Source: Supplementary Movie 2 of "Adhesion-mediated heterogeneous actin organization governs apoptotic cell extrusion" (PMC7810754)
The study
The authors use cultured monolayers of MDCK cells (dog kidney epithelium), trigger apoptosis in single cells, mostly with a UV laser, and film how neighbouring cells behave while the dying cell is expelled (extrusion). They ask what actin structures in the neighbours, and adhesion to other cells and to the substrate, contribute.

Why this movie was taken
Actin can gather both at protruding membrane and in contractile cables, so a myosin marker was added to tell the two apart. Cells stably express GFP-tagged myosin regulatory light chain (MRLC) and were transfected with TdTomato-F-Tractin, an F-actin label. Left panel: F-Tractin (cyan); middle: MRLC (green); both are single slices 2 µm above the basal plane. Right: z-projection of MRLC coloured by height (labelled average projection; the file description says maximal); the colour-to-height key is not given. Z-step 0.5 µm. Printed clock 0 to 201 min, 68 frames, so about 3 min apart. Scale bar 10 µm. No drug treatment is mentioned.

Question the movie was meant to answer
Where, at what height and when do actin and myosin change in the cells around an extruding cell?

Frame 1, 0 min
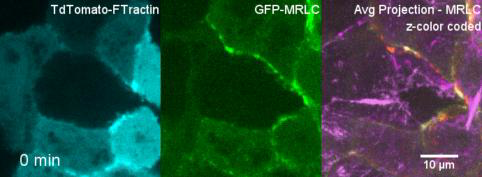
MDCK cells form a sheet held together by cadherin junctions and anchored below by integrin adhesions. When one cell undergoes apoptosis, its neighbours must expel it without opening the barrier. Earlier work on epithelia describes two ways they can do so: crawling beneath it with actin-driven lamellipodia, or squeezing it with a contractile actomyosin cable. F-Tractin reports F-actin in both, whereas MRLC, a myosin II subunit, should mark mainly contractile structures, so comparing them by height can separate pushing from pulling.

The presumed dying cell occupies the unlabelled, teardrop-shaped territory, still broad 2 µm above the base. Its darkness in both channels could reflect low expression or lost contents, so this frame alone cannot stage its death. Myosin is already uneven around it: MRLC lines the borders with the neighbours on its right side, while the left-hand neighbour's edge has little. One right-hand neighbour also concentrates F-actin along its facing edge, a real local enrichment, although overall brightness between cells probably reflects transfection level.

In the projection, straight MRLC bundles and a fine meshwork extend into the territory that is empty at 2 µm. They resemble basal stress fibres, so neighbours may already reach underneath, but they could belong to the dying cell itself.

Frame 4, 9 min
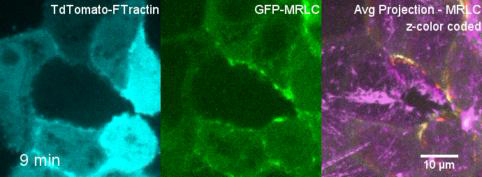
The neighbours advance mainly near the base, while higher up the dying cell is only slightly squeezed. In the projection, the MRLC-lined bundles and meshwork close in on the remaining dark gap, which shrinks to about a third (roughly 70–80 to 20–25 µm²), yet the unlabelled territory 2 µm up loses only about a sixth of its area. The meshwork is missing from the 2 µm slice and resembles stress fibres, so it very probably lies below that plane. That favours neighbours spreading underneath over a cable closing at 2 µm, although the dying cell could still own some of the bundles.

At the narrow tip, the upper right-hand neighbour brings an F-actin-rich edge up to the cell opposite within 3–6 min, and the two stay almost touching. Such a quick, local advance probably includes Arp2/3-driven protrusion, but whole cells move too: the upper neighbour's nucleus comes 2–3 µm closer to the left-hand neighbour's, which barely moves. MRLC along the upper right border becomes more broken and beaded rather than building into a continuous ring, while a short stretch on the lower side of the tip persists, so tension there may be patchy. F-Tractin brightens about 1.3- to 1.5-fold in every neighbour measured, so this general rise does not show actin assembly at the interface.

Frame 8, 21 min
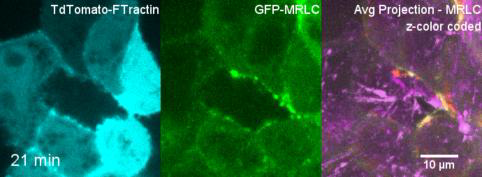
The neighbours now narrow the dying cell's territory at 2 µm too, roughly halving it since 9 min, after the basal gap had already begun to close, so closure seems to spread upward from the base. The left-hand edge moves in mostly during the last few minutes, while the upper and lower edges approach more steadily. Part of the upper advance is whole-cell movement: the upper neighbour's nucleus is now about 4 µm closer to the left-hand neighbour's than at the start, whereas the left-hand nucleus stays put and only its edge extends. This left-hand front carries little MRLC, which fits actin-driven spreading better than a cable, although shrinkage of the dying cell could also draw it inward. In the projection the basal gap is down to a slit of a few µm², and the bundles on its left lose their long parallel arrangement and splay out, probably as adhesions are remodelled.

Myosin does respond, but locally. MRLC along the upper right border thickens into a nearly continuous line by 15 min, then collects at its two ends; along the lower border it rises only briefly. No closed ring forms. At the narrow tip, the two F-Tractin-bright neighbours meet and stay joined, probably establishing new contact.

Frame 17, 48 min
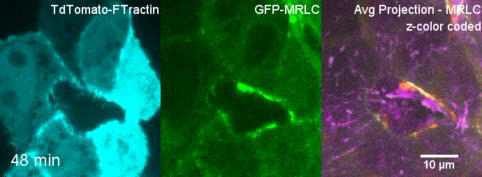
The neighbours now assemble actomyosin around the dying cell, after most of the basal gap has already closed. MRLC stays beaded and shifting until about 36 min, then fuses along the upper right border into a thick, continuous line by 45–48 min. Shorter arcs extend along the lower and lower-left borders, leaving gaps at the upper left, so the earlier absence of a ring is giving way to an incomplete one. In the projection three height codes are nested along the upper right border: a basal-type band innermost, then the code that matches the 2 µm slice, then a third code outermost, presumably higher. The neighbours' wall therefore slopes inward toward the base and undercuts the dying cell, as expected if closure begins below. The basal slit is no longer distinct and the splayed left-hand bundles fade.

The territory at 2 µm narrows mainly before about 36 min, from about 170 to 100 µm² and chiefly from the left, where the neighbour's F-actin-rich edge forms small fingers and loops with little MRLC. These are probably protrusions, though retraction fibres are possible. As myosin then accumulates, the opening stays near 85–100 µm², so the cable may be building tension against a resisting cell rather than yet constricting it.

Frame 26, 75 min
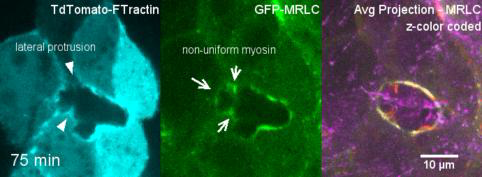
The neighbours now split the work by height: a contractile ring completes itself above while actin-driven protrusion continues at 2 µm. In the projection, separate MRLC arcs join between about 57 and 72 min into a nearly continuous, smooth oval of fairly uniform height code. Most of this oval, notably its lower-left arc, is missing from the 2 µm slice and differs in code from the basal bundles, so it very probably lies above both. This completes the earlier partial ring, and its rounding suggests shared tension across cells.

At 2 µm the outline stays irregular. By about 63 min the territory bulges between the two lower neighbours as a distinct rounded lobe, perhaps the dying cell squeezed into a weak point. MRLC first spreads as a thin rim around the left end, and the ragged F-actin edge there smooths until about 66 min. From 69 min the left-hand neighbours protrude again, pushing F-actin-rich edges inward by roughly 2–3 µm by 75 min, and the rim breaks into patches, matching the authors' "lateral protrusion" and "non-uniform myosin" labels. Pushing probably resumes where the cortex is less evenly contractile, although local myosin patches could also be pinching this end. The thick upper-right MRLC line thins at 2 µm while the higher ring code strengthens, so myosin probably redistributes upward rather than simply being lost.

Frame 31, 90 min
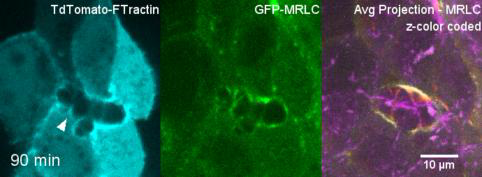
The neighbours now partition the dying cell's territory at 2 µm instead of closing it evenly. From 75 to 78 min, MRLC gathers at the two facing patches near the left end; by 81–84 min a thin MRLC strand spans the neck between them, where the lower-left neighbour's F-actin-rich edge has advanced. Protrusion and local contraction therefore probably cooperate here, which strengthens the earlier pinching alternative. By 90 min the strand has given way to small MRLC loops around rounded lobes, and the lower lobe is almost cut off. Neighbours may be wrapping the dying cell piecemeal, but it could also be blebbing or fragmenting, which would produce similar round shapes. An F-actin loop inside the territory at 81 min is gone by 84 min, probably a short-lived protrusion.

The oval ring above weakens for a few minutes: its MRLC falls to about half by 84 min, with gaps at the left and lower right and a modest flattening, while the upper arc stays strong. By 90 min the lower arcs are brightening again, so this looks like a brief loss of contractility, or of level, rather than dismantling. MRLC strands now link the upper arc to the inner mesh, perhaps coupling tension between heights.

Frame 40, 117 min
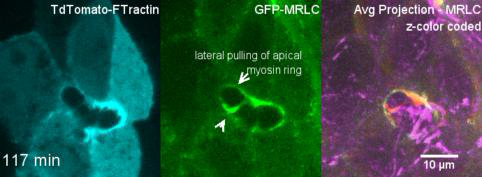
The neighbours now rebuild the contractile ring and draw it sideways, while actin assembles strongly at the opposite end. The ring's MRLC arcs rejoin by about 99–102 min and tighten into a rounder oval by 108 min, from roughly 19 by 15 µm at 72 min to 15 by 13 µm. Between 114 and 117 min the ring becomes a smaller loop over the upper-left lobe, and its lower-right arc is lost. That fits the authors' label, "lateral pulling of apical myosin ring", which also places the ring at the apical side, though disassembly of that arc could contribute.

At 2 µm, MRLC builds from 102 min at the lower side of the neck, probably narrowing it around the upper-left lobe, which had reopened by 99 min. The cut-off lower lobe mostly shrinks away. From 105 min the lower right neighbour holds a small, dark round compartment close by, without a clear F-actin coat; it may be a vacuole or a pocket cut off from that lobe.

From about 105 min, the right-hand neighbours build a thick F-actin crescent around the right end, with a ragged inner edge by 117 min. MRLC there stays comparatively thin and hardly rises, favouring actin-driven pushing, which may help displace the dying cell toward the ring.

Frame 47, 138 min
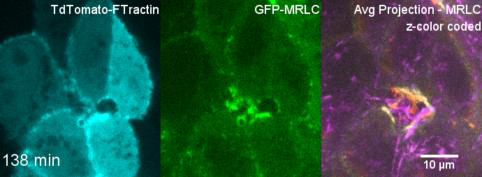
The neighbours now divide what remains of the dying cell at 2 µm into separate compartments and close most of them. By 120 min, the right-hand neighbours' F-actin-rich edges extend toward each other and a thin strand bridges the territory; by 123 min F-actin fully encircles the right lobe, squeezing it to about 9 µm². MRLC also lines this lobe, thickest near the bridge, so protrusion probably seals the compartment while myosin tensions it. The thick F-actin ring is gone by 132 min and the lobe has widened to about 16 µm², which suggests that pressing had held it small and that it rebounds once the actin disassembles.

At the opposite end, an MRLC ring tightens steadily around the upper-left lobe, from about 5 to 2 µm across by 132 min, and breaks into small loops by 138 min, consistent with local constriction. Small loops replace the middle lobe too, perhaps enclosing membrane or cell fragments. In the projection, the upper-left loop keeps the code of the 2 µm plane while the loop around the right lobe partly carries the higher one, matching the authors' label "multi-rings spanning different planes"; these then merge into a compact tangle. The neighbours are therefore constricting different parts of the cell at different levels.

From 123 min, F-actin strengthens along the border between the two lower neighbours, then beneath the remaining lobe, probably consolidating their contact.

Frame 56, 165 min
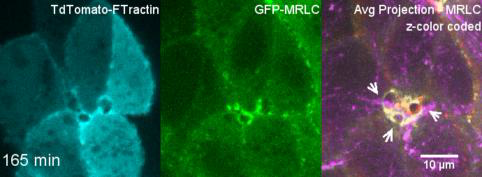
The neighbours now rebuild a contractile ring around the whole site, and the last large compartment at 2 µm gives way as it tightens. In the projection, the tangled MRLC arcs join along the lower side by about 150–156 min into a ring with the higher height code, which narrows from roughly 12–14 to 10–11 µm, mostly side to side, by 165 min. The authors' arrows surround it, probably marking the late contraction. Long basal bundles fade, though a thick strand persists between the lower neighbours and thinner ones reach out to either side.

The right lobe keeps widening until about 153 min, from 16 to 23 µm², despite F-actin and MRLC beneath it, so these do not yet push it closed; the dying cell may be forced into this last opening as the others seal. It then shrinks to about 10 µm² by 162 min, and F-actin invades it by 165 min as local MRLC thins.

From 144 min the lower-left neighbour gains small F-actin rings, and at 150 min it holds two round compartments with strong F-actin coats and some MRLC. The coats are largely gone by 153 min, but the compartments remain, and one is still present at 165 min. Losing a coat while keeping the compartment fits recent internalisation, so the neighbour may be engulfing apoptotic fragments, although macropinosomes or cut-off membrane folds could look similar.

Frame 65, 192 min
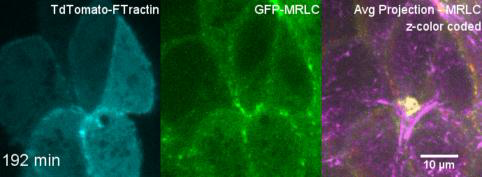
The neighbours now finish closing the site at 2 µm, while the contractile ring above stays open for another quarter of an hour, so sealing still runs from the base upward. At 2 µm the right lobe narrows to a triangle by 168 min, and the open compartments are gone by 174 min, leaving F-actin patches at the new contacts. MRLC changes from loops to a V-shaped, later beaded line along these borders, as expected if closure cortex becomes ordinary junctional cortex.

In the projection, the ring first loses its left part and shrinks from about 11 to 7 µm by 174 min. It then hardly narrows: it is open on one side, becomes a complete loop about 6 µm wide at 186–189 min, and its dark centre fills within the next 3 min. No such loop is seen at 2 µm, so it lies above, and its sudden filling probably marks pinching of the last connection to the dying cell. Expulsion itself is not visible. Below, MRLC bundles thicken into a Y converging under the focus, reversing the basal fading I noted; neighbours may be re-anchoring and pulling across the sealed site.

At 177 min F-actin flares at the junction of the lower neighbours and in the lower-left one. By 180 min the lower right neighbour holds a round compartment beside the flare, coated on its border-facing side. It moves inward, favouring uptake, although whether it contains apoptotic debris or fluid is unclear.

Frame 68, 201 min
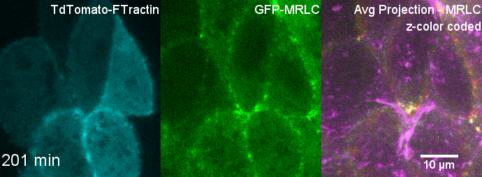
The neighbours now start to take down the contractile focus and settle into ordinary contacts, while the basal actomyosin outlasts it. In the projection, the MRLC focus loses about 40% of its area between 192 and 195 min without dimming at its brightest point, then dwindles more slowly to about half, lingering as a small triangular patch where the borders meet. Basal MRLC stays bright, so bleaching cannot explain this. Myosin probably disassembles once little is left to constrict, although the last remnant of the dying cell could also have carried some signal away, which would suit the abrupt first step; its departure is not visible.

Below, the Y persists and its stem becomes more compact by 201 min, probably pulling the new contact together. At 2 µm, F-actin patches even out into a continuous line between the two lower neighbours, with beaded MRLC along the meeting borders and no reopening.

The lower right neighbour's compartment loses its F-actin coat, shrinks and is no longer distinct by 201 min. Fluid uptake or movement out of plane therefore remains as plausible as engulfed debris.

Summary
The neighbours expel a presumed apoptotic cell by combining actin-driven spreading, whole-cell movement and myosin contraction, and they close the site from the base upward. From 0 to 21 min the basal gap falls from about 75 µm² to a slit, while the territory at 2 µm drops from about 420 to 170 µm². The upper neighbour's nucleus approaches the left-hand one by about 6 µm in 48 min; the left-hand cell barely moves but extends an F-actin-rich, MRLC-poor edge. MRLC arcs then thicken (48 min) and join into a nearly continuous oval above the 2 µm plane (57–72 min). Closure is not a single purse-string: the oval weakens at 81–87 min, recovers by 99–102 min, tightens, loses an arc by 117 min, and is rebuilt around the site by 150–156 min. Meanwhile protrusions and local myosin split the territory at 2 µm into lobes (72–138 min); the right one rebounds from about 9 to 23 µm² (123–153 min) before closing. The last openings there close by 174 min. A loop about 6 µm wide persists above until 189 min, fills by 192 min and loses about 40% of its area by 195 min, while basal MRLC bundles persist at 201 min. Expulsion itself is not visible.

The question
Largely answered for this event. F-actin and MRLC separate best early at 2 µm, where the left-hand edge advances with little myosin (21–48 min), and at 105–117 min, when the right-hand F-actin crescent grows while MRLC barely rises; later MRLC joins it, so pushing and contraction cannot always be separated. The height key is missing, but structures in the 2 µm slice share one code, the stress-fibre-like mesh has another, and most of the ring has a third that is mostly absent at 2 µm; the authors also label the ring apical. The order of mesh, 2 µm arcs and ring is therefore well supported, though not exact heights. At 48 min these levels are nested, with the lowest furthest inward, so neighbours undercut the dying cell. Limits remain: F-actin is shown in only one plane, and this is one event without perturbation, so necessity is untested.

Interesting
First, neighbours form round compartments near the closing site: an uncoated one from 105 min, two with F-actin coats at 150 min that lose the coats within about 3 min but persist, and one that follows an F-actin flare at 177 min. Neighbours may engulf fragments while extruding the rest; zebrafish embryonic epithelium takes up apoptotic cells through F-actin-rich cups (PMC13522565). Macropinocytosis is equally plausible. Confidence is low. Labelling the dying cell's membrane and adding a fluid-phase dye would separate these.

Second, the ring weakens and re-forms before its final closure, and a loop stays open for about 15 min after the 2 µm plane has sealed. Contractility may pulse, or the ring may yield to a resisting cell; changes in its height could mimic the first part. Confidence is moderate that it reorganises, low about why. RhoA biosensor imaging with full stacks, plus laser cuts at each phase, would test it.

Third, MRLC bundles form a Y under the focus and outlast much of it. Neighbours may re-anchor and reinforce the new contact after sealing. Confidence is high in the persistence, low in the function. Imaging paxillin and traction forces, then cutting the Y, would show whether it bears load and prevents reopening.

